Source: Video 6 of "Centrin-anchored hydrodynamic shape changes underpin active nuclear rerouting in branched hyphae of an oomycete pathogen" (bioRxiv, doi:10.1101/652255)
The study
The authors film fluorescently labelled nuclei in P. palmivora, a filamentous plant pathogen whose hyphae are tubes without cross-walls that hold many nuclei. They follow nuclei during cyst germination, plant infection and growth in culture, and ask how nuclei move and are distributed along the hyphae.

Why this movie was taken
It is part of the basic description of growth without a plant, where hyphal tips can be imaged. The strain is the transgenic line LILI-td-NT, with no drug treatment, grown on V8 agar; plates were flooded with sterile water for imaging. Cytoplasmic tdTomato (red) fills the hyphae; mTFP1 with a nuclear localization signal (cyan) marks nuclei. It is a single-panel confocal time-lapse, one frame every 4.8 s. The movie opens with a title card; a clock is printed in the frames and reads 105.6 s at frame 23, the last. Scale bar 20 µm.

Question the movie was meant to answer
How are nuclei positioned near hyphal tips, and how, if at all, does each one move over time compared with its neighbours?

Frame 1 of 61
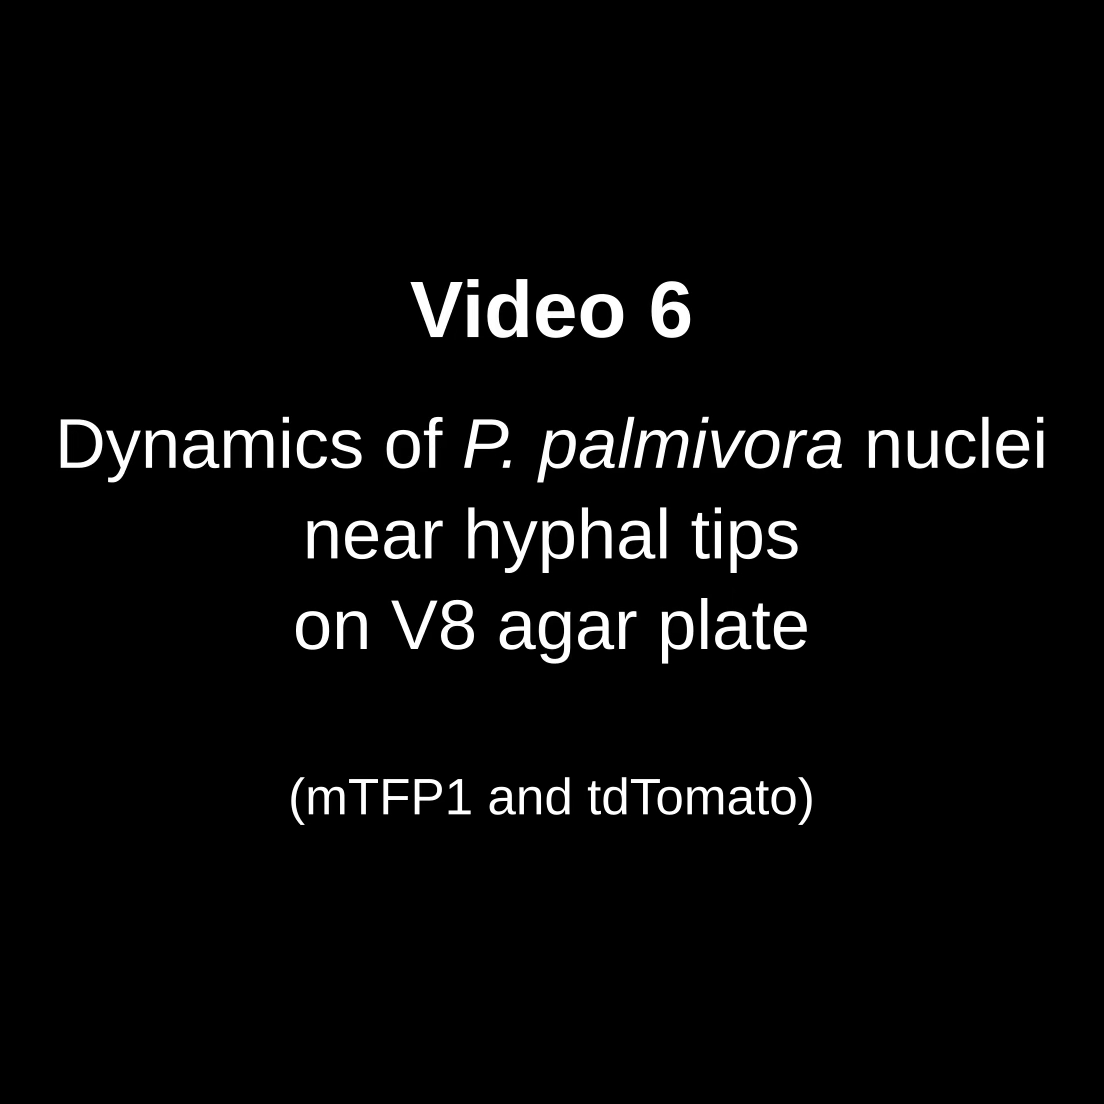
Phytophthora palmivora grows as a coenocyte: each hypha is a continuous tube without cross-walls, so many nuclei share one cytoplasm and nothing built into the tube fixes where each one sits. In oomycetes and other tip-growing cells, secretory vesicles deliver wall and membrane to the apex while turgor drives it forward, and the nuclei behind must follow if the new cytoplasm is to stay supplied with transcripts. Known ways to move them include bulk cytoplasmic flow, which should carry neighbouring nuclei along together, and motors pulling on microtubules or forces from actin, which can move one nucleus past another, stop it or reverse it.

The two markers should help separate these possibilities. Cytoplasmic tdTomato outlines the living tube and its tip, and should dim where vacuoles exclude it; mTFP1 with its localization signal is imported through nuclear pores, so each compact mTFP1 body should be one nucleus. At 4.8 s per frame, single nuclei can probably be followed against their neighbours and the advancing apex, in untreated hyphae without a host.

The hyphae are not yet in view: this frame is only the title card, so nuclear spacing, tip growth and motion all remain open.

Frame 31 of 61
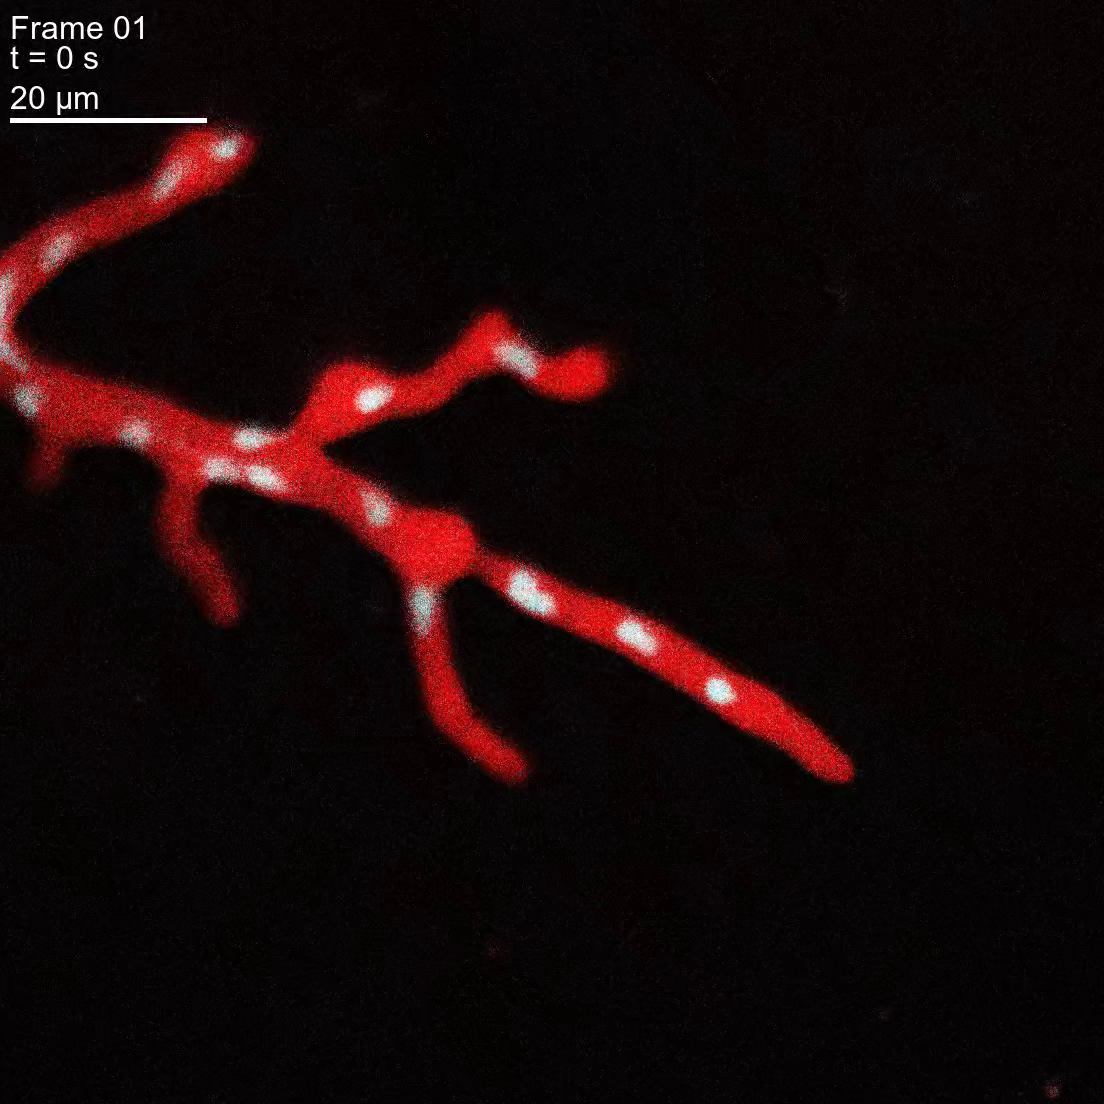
The coenocyte keeps its nuclei in the hyphal shafts and leaves varying lengths of cytoplasm free of them at its tips. In the longest, tapered hypha, tdTomato runs right to the apex, but the leading mTFP1 nucleus sits about 16 µm behind it, with others following at roughly 10–12 µm intervals. That hints at active spacing, since passive drift would probably scatter them more randomly, though three bodies in one snapshot cannot show this. The third body is two-lobed and holds about twice the mTFP1 of the leading nucleus: two touching nuclei, one large deformed nucleus or a late division.

The setback is not universal. A nucleus lies within about 3 µm of the swollen end of the hypha that leaves the trunk farthest back, and another about 9 µm behind the end of the lumpy branch at the fork, while a side branch on the trunk shows none and another has one only at its base, perhaps entering. So branches probably can start before nuclei arrive, although out-of-focus nuclei could be missed. The clock reads zero, so nuclear movement and tip growth cannot yet be judged.

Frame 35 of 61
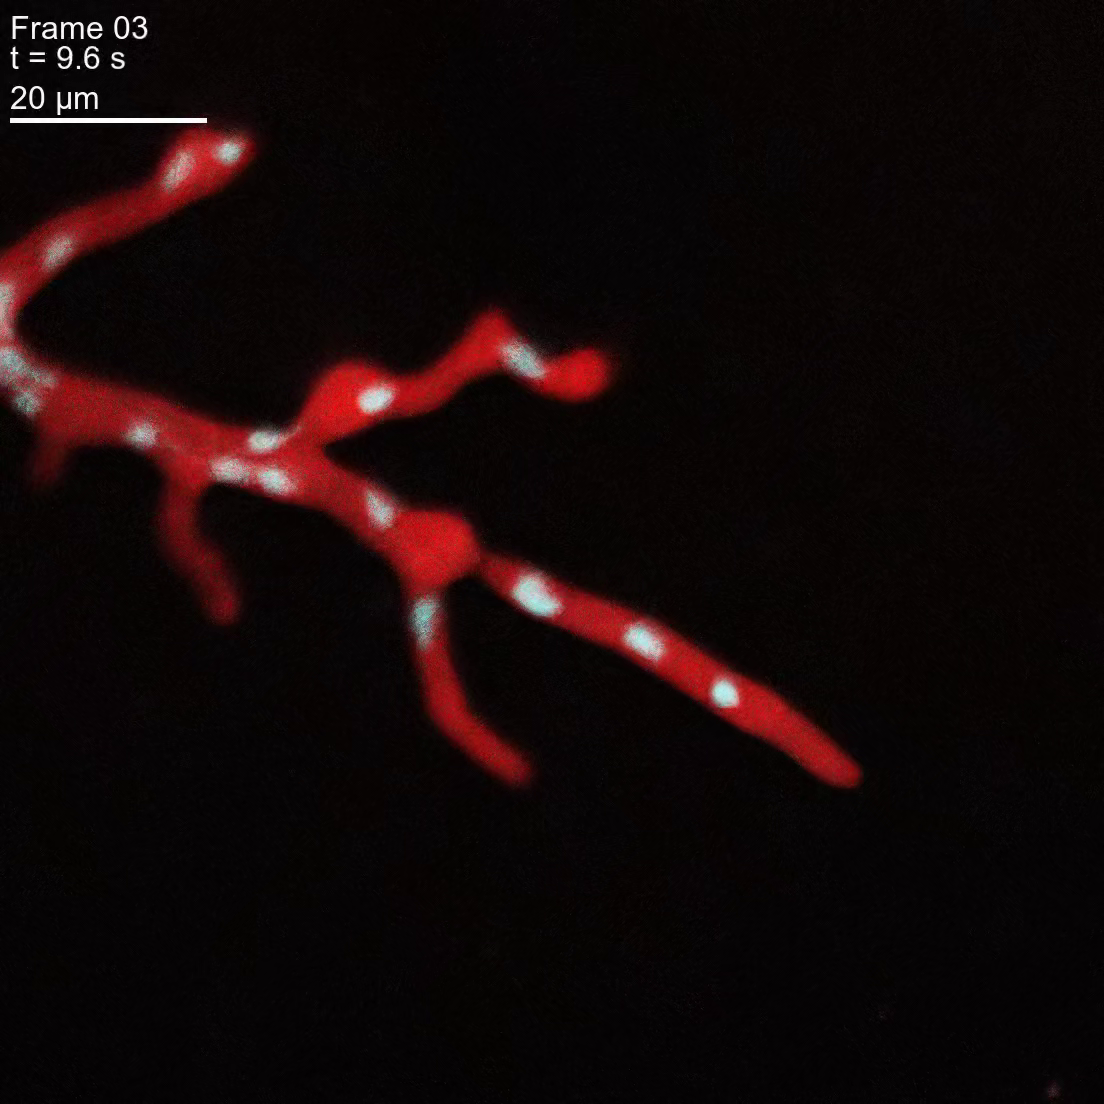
The nuclei are being moved toward the tips, and in the fastest-growing hypha they keep pace with the apex. In 9.6 s that apex advances about 0.7 µm (roughly 4–5 µm/min), and its three leading nuclei move forward by about 0.6–1 µm. The nuclear-free tip therefore stays near 16 µm and the nuclear spacing barely changes, which supports active positioning, although shared flow could also do this.

Elsewhere, speeds differ. Three trunk nuclei behind the fork travel about 1–1.4 µm while the next one ahead hardly moves. In the swollen hypha that leaves the trunk farthest back, the second nucleus closes on the first by about 1.2 µm without clear tip extension. Uniform bulk flow alone fits this poorly; motors or local cytoskeletal forces probably contribute. A faint mTFP1 thread runs from one trunk nucleus toward the branch at the fork, possibly a nuclear extension under pull.

The nucleus at the side-branch base moves about 1.3 µm inward, supporting entry. The two-lobed body shortens only slightly, which does not tell touching nuclei from a late division.

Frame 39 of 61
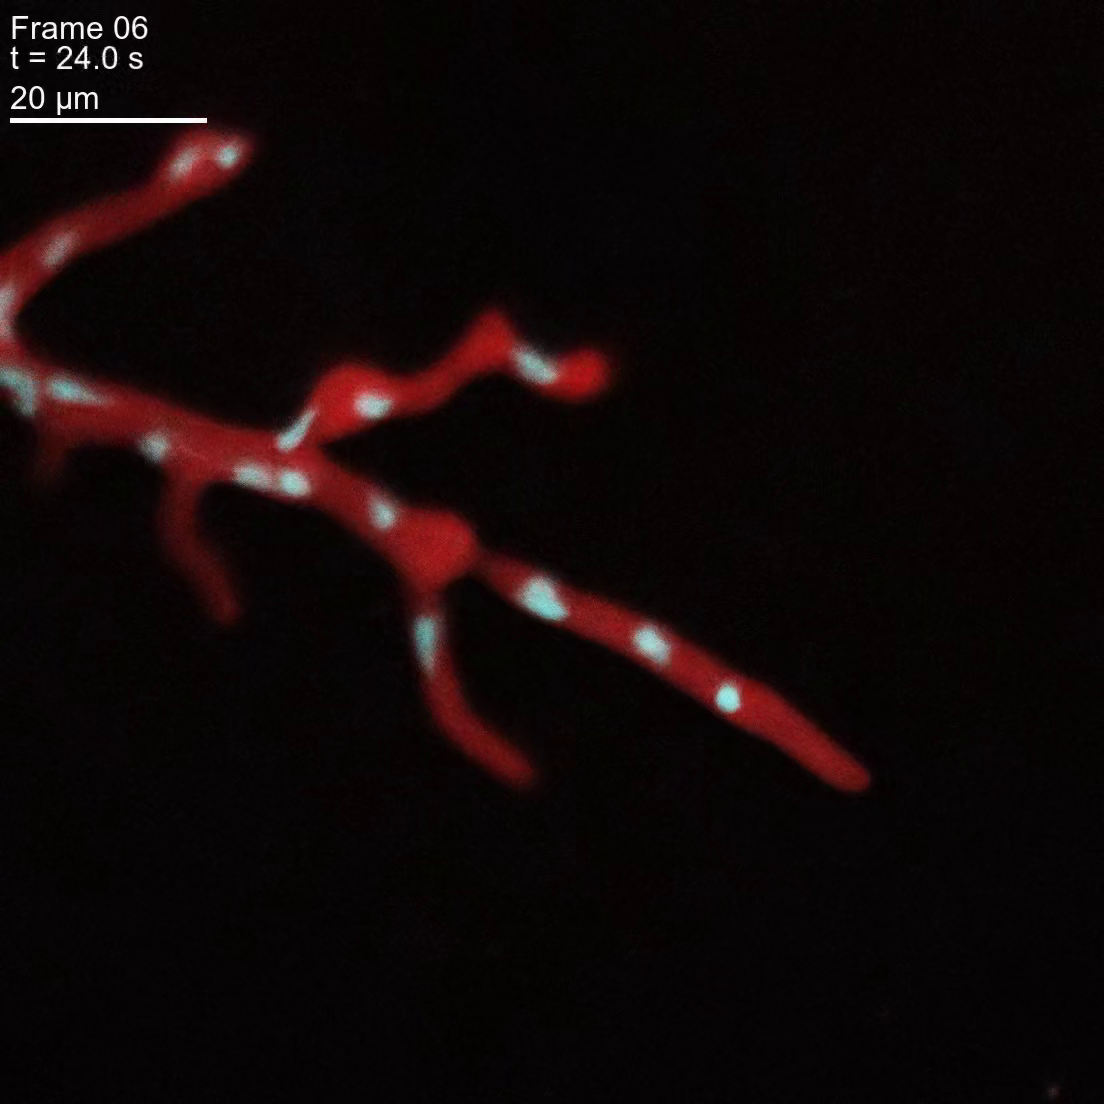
A trunk nucleus is being drawn into the branch at the fork, leading end first. The faint mTFP1 thread reported earlier has thickened steadily as the rounded body behind it narrows, leaving a spindle about 5 µm long that points into the branch. This supports the thread being part of the nucleus. Its centre moves about 3 µm in 14.4 s, roughly three times the apex's speed, while the nucleus just ahead in the branch bulge makes no forward progress. A local pull, probably by microtubule motors, explains this better than shared flow, though squeezing through the junction could add to the stretching. Farther back, another nucleus moves out of the cluster with a similarly tapered leading end.

The neighbouring trunk pair advances about 2 µm, closing on a slower nucleus ahead. In the long hypha, the apex gains about 1.1 µm and its three leading nuclei 0.6–0.9 µm, so the nuclear-free tip stays near 16–17 µm: spacing is roughly kept there, but nuclei elsewhere move independently.

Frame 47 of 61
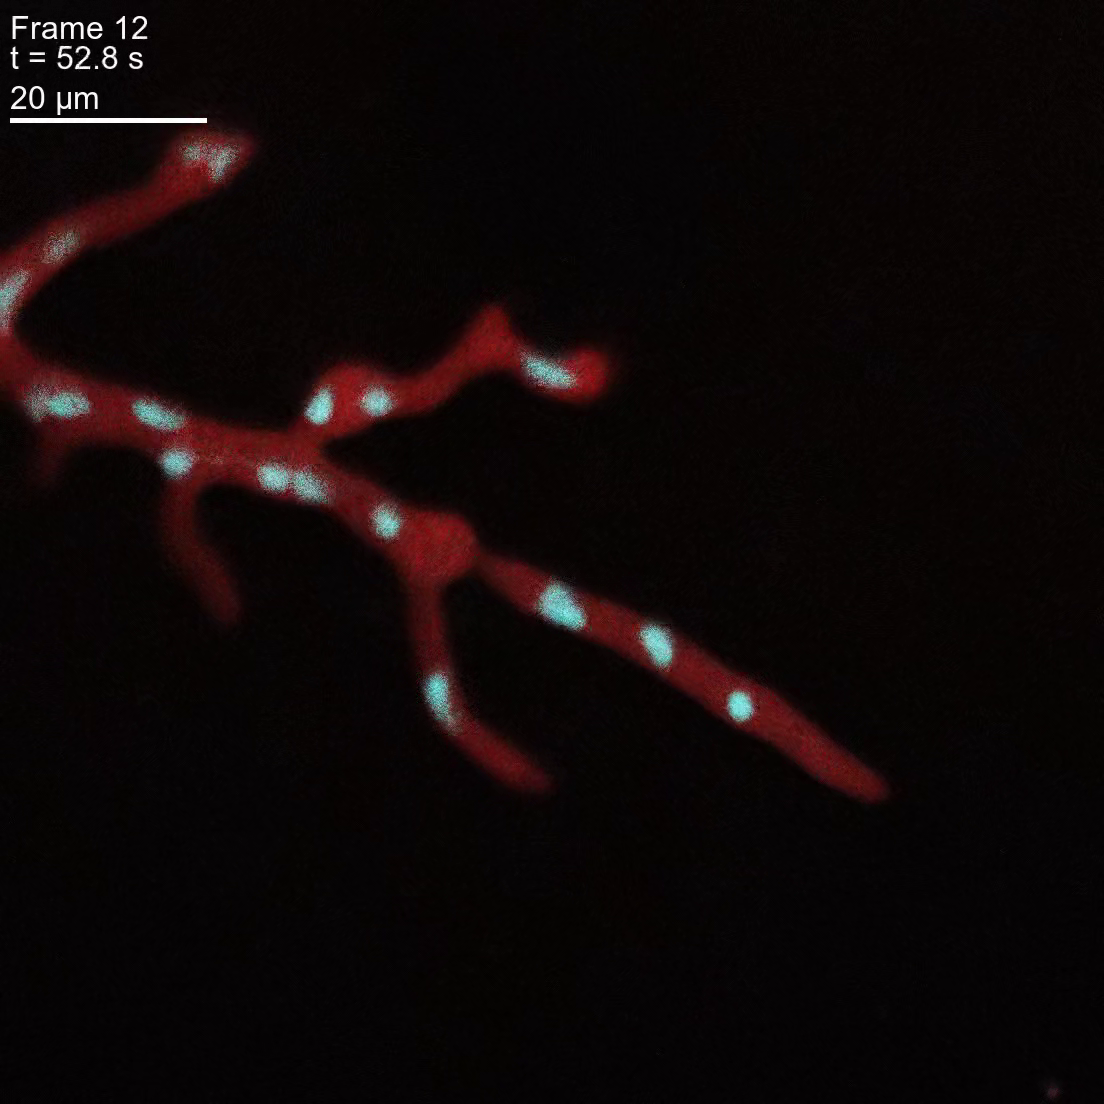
Nuclei in this coenocyte are being moved at individual speeds, even within one stretch of tube. The tapered nucleus leaving the rear cluster travels about 9 µm in 28.8 s (near 19 µm/min), drawing almost level with a neighbour on the opposite side of the trunk that moves only about 3 µm. Bulk flow alone explains this poorly; cytoskeletal pulling is more likely.

The side-branch nucleus moves about 6 µm, still tapered at its leading end, while its tip grows about 1.5 µm. It is catching up with an apex that started ahead of it, supporting late nuclear supply to new branches. The spindle-shaped nucleus has cleared the fork and shortened into an oval, so its stretch was temporary, fitting either a relaxed pull or release from the narrow junction.

In the long hypha, the apex gains about 2 µm and the nuclear-free tip stays near 17 µm, but its second nucleus lags (under 1 µm) as the third gains nearly 2 µm. The earlier steady spacing therefore holds only approximately.

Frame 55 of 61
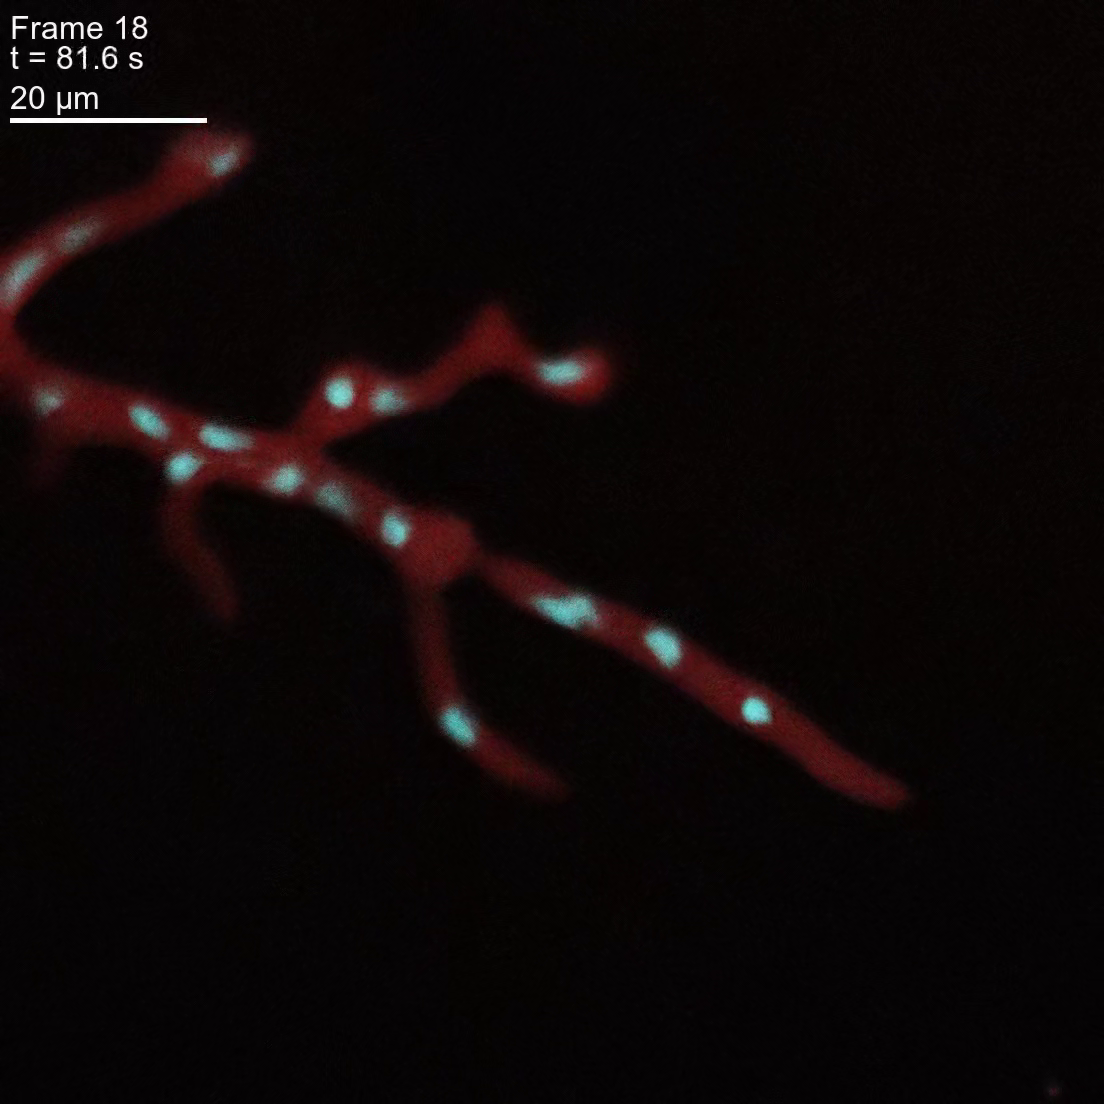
One nucleus now overtakes another inside the shared tube. The fast, tapered trunk nucleus moves another 7 µm (about 15 µm/min), passing a neighbour that shifts less than 1 µm beside an empty side branch's mouth. A second nucleus leaves the rear cluster and follows it, covering about 8.5 µm, while one behind stays put. Two successive nuclei on the same side of the trunk suggest a shared cytoskeletal track, though a local stream along that side remains possible. Uniform bulk flow does not fit.

The side-branch nucleus advances about 3.4 µm, mostly early, then becomes more compact and slows to roughly its apex's pace, about 13 µm behind it. That hints at regulated distance from the tip: fast catch-up, then tracking. In the hypha farthest back, the second nucleus fades, probably leaving focus, while the front one holds its place.

In the long hypha the apex gains about 2.3 µm, the leading nucleus 1.6 µm and the next two only about 0.7 µm each. The nuclear-free tip has lengthened to nearly 18 µm, so following is loose. The two-lobed body draws out from about 6 to 7 µm with a tapered rear, so tapering is not always at the leading end. The touching trunk pair separates.

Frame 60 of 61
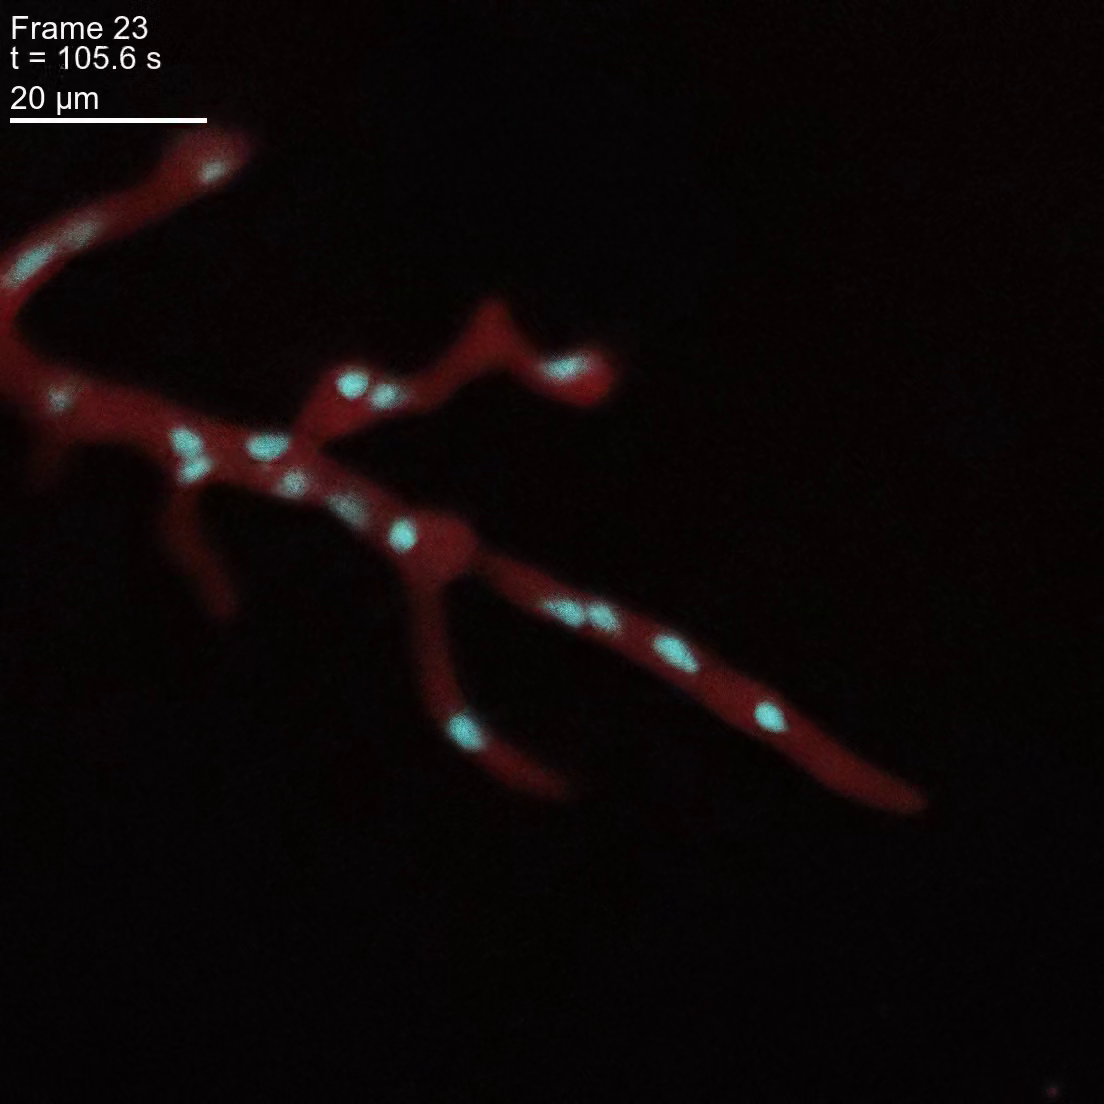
Each nucleus keeps its own speed and, in one place, its own direction. In the hypha farthest back, the nucleus nearest the tip slips back about 1.4 µm over 24 s without clear tip growth, while the rearmost visible nucleus moves forward about 1.5 µm and the one between gains less than 1 µm. Opposed motors could explain this better than one-way flow, although the retreating nucleus is dim and may be tilting out of focus.

Both fast trunk nuclei slow to about 11 µm/min and lose most of their taper, so stretch and speed fall together, but they keep their spacing, consistent with a shared track. The follower draws alongside the nucleus at the empty branch's mouth, which still does not enter.

In the long hypha, the apex gains about 1.8 µm and the first two nuclei about 1.3–1.6 µm, so the nuclear-free tip holds near 18 µm and the earlier widening pauses. The two-lobed body resolves into two nuclei about 3 µm apart, with little change in their combined size. That favours touching nuclei parting, but a late division remains possible. The side-branch nucleus still tracks its apex.

